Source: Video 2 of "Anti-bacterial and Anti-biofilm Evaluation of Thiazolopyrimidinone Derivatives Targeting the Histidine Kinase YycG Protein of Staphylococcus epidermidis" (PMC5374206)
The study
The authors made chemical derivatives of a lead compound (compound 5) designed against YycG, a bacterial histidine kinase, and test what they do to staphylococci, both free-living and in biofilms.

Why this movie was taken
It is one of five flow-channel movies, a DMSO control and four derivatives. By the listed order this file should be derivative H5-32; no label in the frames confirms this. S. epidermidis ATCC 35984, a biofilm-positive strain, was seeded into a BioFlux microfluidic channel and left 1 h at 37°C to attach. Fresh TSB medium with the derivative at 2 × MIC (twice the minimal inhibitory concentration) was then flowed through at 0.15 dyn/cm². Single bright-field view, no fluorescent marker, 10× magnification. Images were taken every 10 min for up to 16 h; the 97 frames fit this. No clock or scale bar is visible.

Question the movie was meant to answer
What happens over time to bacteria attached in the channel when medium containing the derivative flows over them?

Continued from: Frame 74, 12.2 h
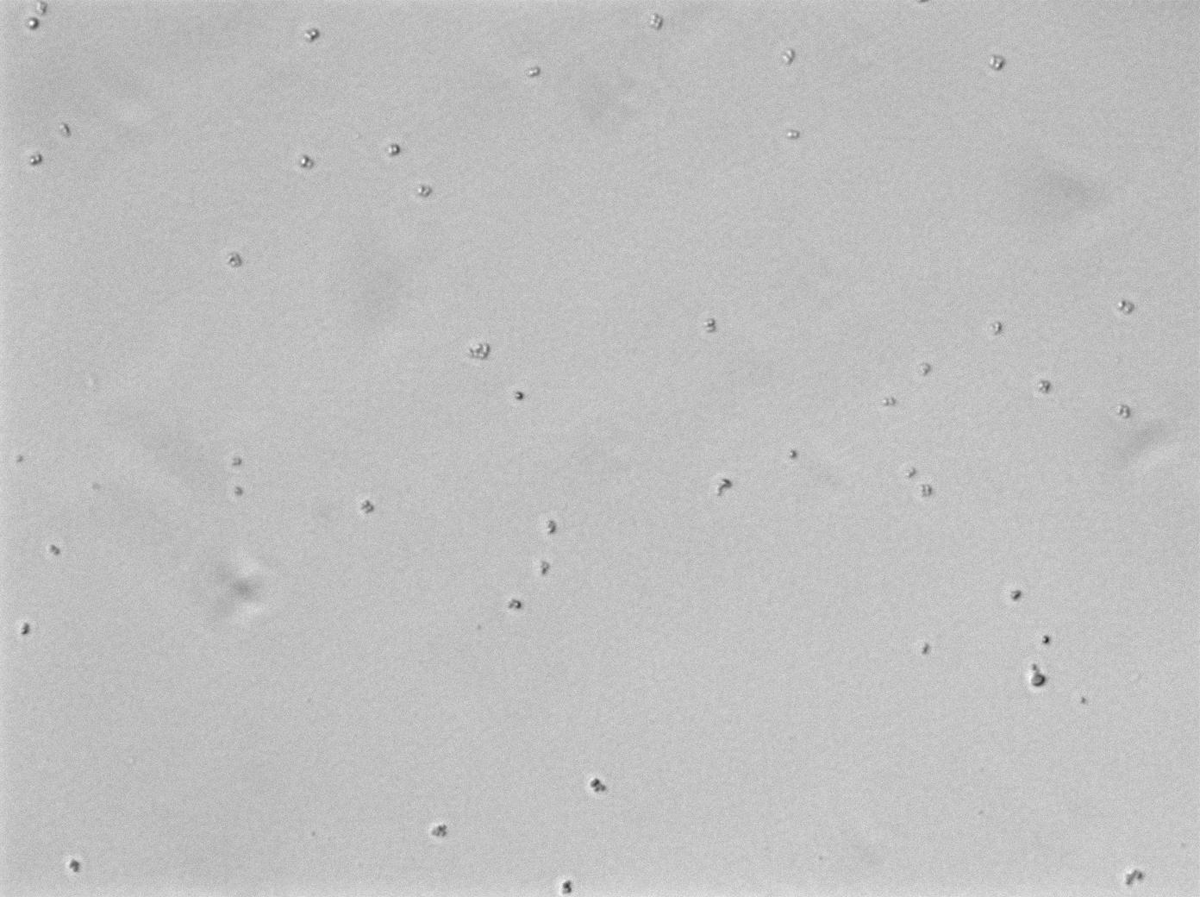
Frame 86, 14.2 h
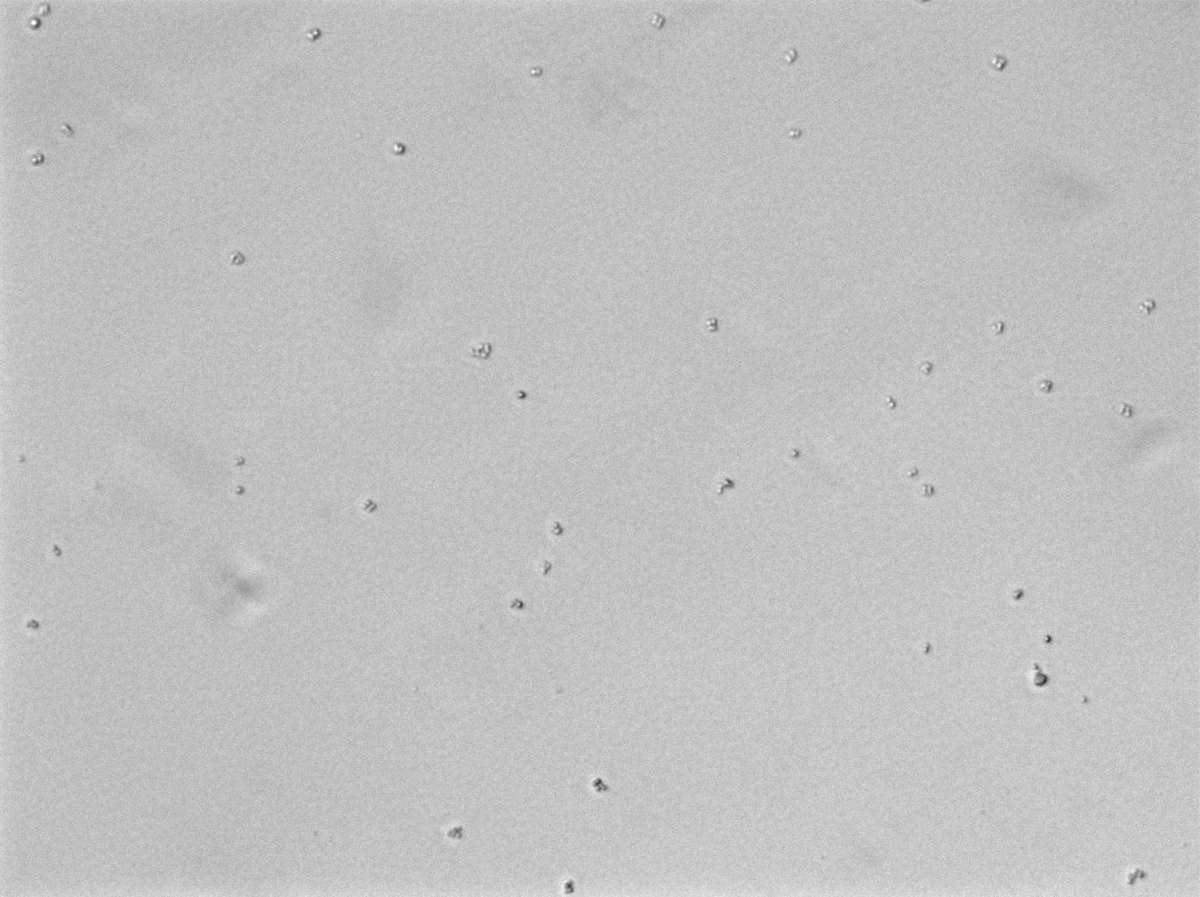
The arrested clusters are losing their grip in two ways: slow creep and sudden release. Several survivors have crept in roughly the same direction, probably downstream. One low cluster inched along throughout, another slid by 12.5 h, held, and slipped again by 14.2 h, and a third near the edge turned and shifted at 13.7 h. Creep without loss of the whole cluster suggests that adhesive contacts break and re-form one by one under drag.

Three well-separated clusters, each distinct at 13.2 h, were all gone by 13.5 h, while a neighbour lying between two of them stayed. Such bunching supports my guess of brief flow disturbances, with differences in bond strength deciding who leaves; rupture cannot be ruled out. Groups caught at 13.0 and 13.2 h left just as quickly, so replacement still fails.

About 44 clusters and small remnants remain. None has visibly gained cocci, and further paling is slight. Even after 14 hours there is no regrowth or biofilm, which fits lasting inhibition or death but does not identify the target.

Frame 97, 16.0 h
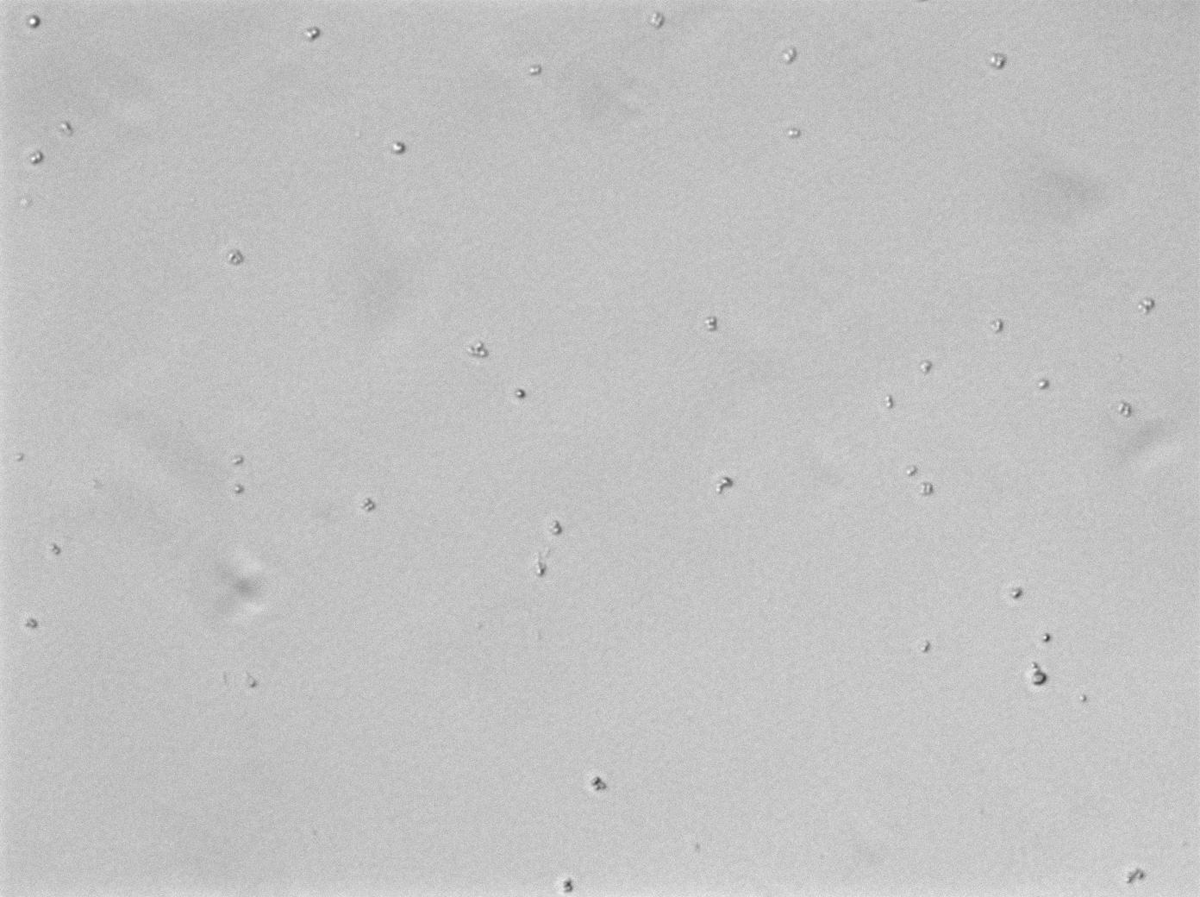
The arrested population ends the run still coming apart, piece by piece, with no recovery. Four of 44 clusters left, staggered over the first hour or so: a small group beside a dark neighbour by 14.5 h, others by 14.8, 15.0 and 15.3 h. This spacing suggests individual bonds failing at different times, unlike the bunched losses before. A second large cluster, to one side of the central one, shed several cocci by 14.8 h, and another cluster shrank by 16.0 h, so links between daughters are also yielding.

Thin, faint slivers touched down from 15.0 h and kept shifting, and a couple remained at 16.0 h. Some lay beside one already pale cluster just before it shifted and changed shape by 15.3 h; by 16.0 h it had a thin tail. The tail is therefore more likely a caught sliver than stretched cell material. The slivers could be envelope fragments or debris carried by the flow.

About 40 clusters and small remnants remain, some 35 of them founders, with no visible growth or biofilm after 16 hours. That fits lasting inhibition or death. The DMSO channel, overgrown by thick biofilm at this time, supports attributing it to the derivative; attributing it to YycG needs a molecular test.

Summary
*S. epidermidis* normally founds a biofilm by attaching through surface proteins, dividing, and holding its daughters together with PIA. Division requires wall hydrolases, which in staphylococci are controlled by the essential kinase YycG. Here the founders attached but never built. Nearly seventy pairs and clusters were present at 0 h. Flow removed weakly held cells early, leaving about fifty by 2.2 h, and losses then nearly stopped by 4.2 h. The survivors kept their places but gained no visible cocci, while cells in the DMSO movie made clusters of a dozen or more within 2.2 h. From about 4 h the whole population paled gradually, by different amounts, and lighter centres inside persistent rims became common by 10–12 h. This could be loss of contents from intact envelopes, but focus drift can produce much the same look. From about 11 h anchorage weakened again: clusters crept, shed cells or vanished suddenly, some together at 13.5 h, others staggered up to 15.3 h. Captured cells rarely replaced them. About forty clusters and remnants, some 35 of them founders, remained at 16.0 h, with no regrowth.

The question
Attached bacteria under this medium stop at the founding stage: they do not visibly grow, build no biofilm, and slowly thin out over 16 h. The movie shows that outcome clearly. The 0.0 and 2.2 h frames show early washout, the 8.2 h frame shows arrest with paling, and the 12.2 and 16.0 h frames show renewed loss without recovery. The DMSO movie gives the contrast: founders wash out there too, so early loss is not specific, but the rest grow into towers that cover about three quarters of the field by 12 h and nearly all of it by 14 h. Arrest therefore goes with the derivative, and the other three derivative movies show it too, with one channel each. The compound's identity as H5-32 rests on file order. Bright-field cannot separate inhibition from death, gradual leakage from a focus change, or detachment from lysis between frames. Nothing here identifies YycG as the target.

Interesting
Clusters paled unequally: every founder cluster followed to the end lost contrast, but the loss since 2 h ranged from about a quarter to two thirds. This could mean that damage depends on wall or cell-cycle state when exposure begins. I am moderately sure of the unevenness, much less sure of leakage, because a fixed blemish faded somewhat too and untreated cocci in the DMSO movie also show light centres. Propidium iodide with a membrane-potential dye and focus-locked imaging would test it, and a switch to drug-free medium would show which cells can recover.

Anchorage weakened again after hours of stability, with creep in roughly one direction. Adhesins may be lost or degraded without renewal, so bonds fail under steady drag. The creep is fairly clear, its cause a guess; flow disturbances could explain the bunched losses. Logged flow, shear ramps and AtlE staining would help.

Clusters shed cocci without growing, including the large central one. That is not what YycG/YycF loss alone would predict: *S. aureus* cells without it fail to separate [PMC3046168], and *S. epidermidis* with *yycF* silenced makes about five times more PIA and larger clusters [PMC5405149]. Hydrolases already in the wall, or cells too damaged to make PIA, could let links yield. Confidence is low; PIA staining, zymography and a YycG-depletion strain under the same flow would test this.

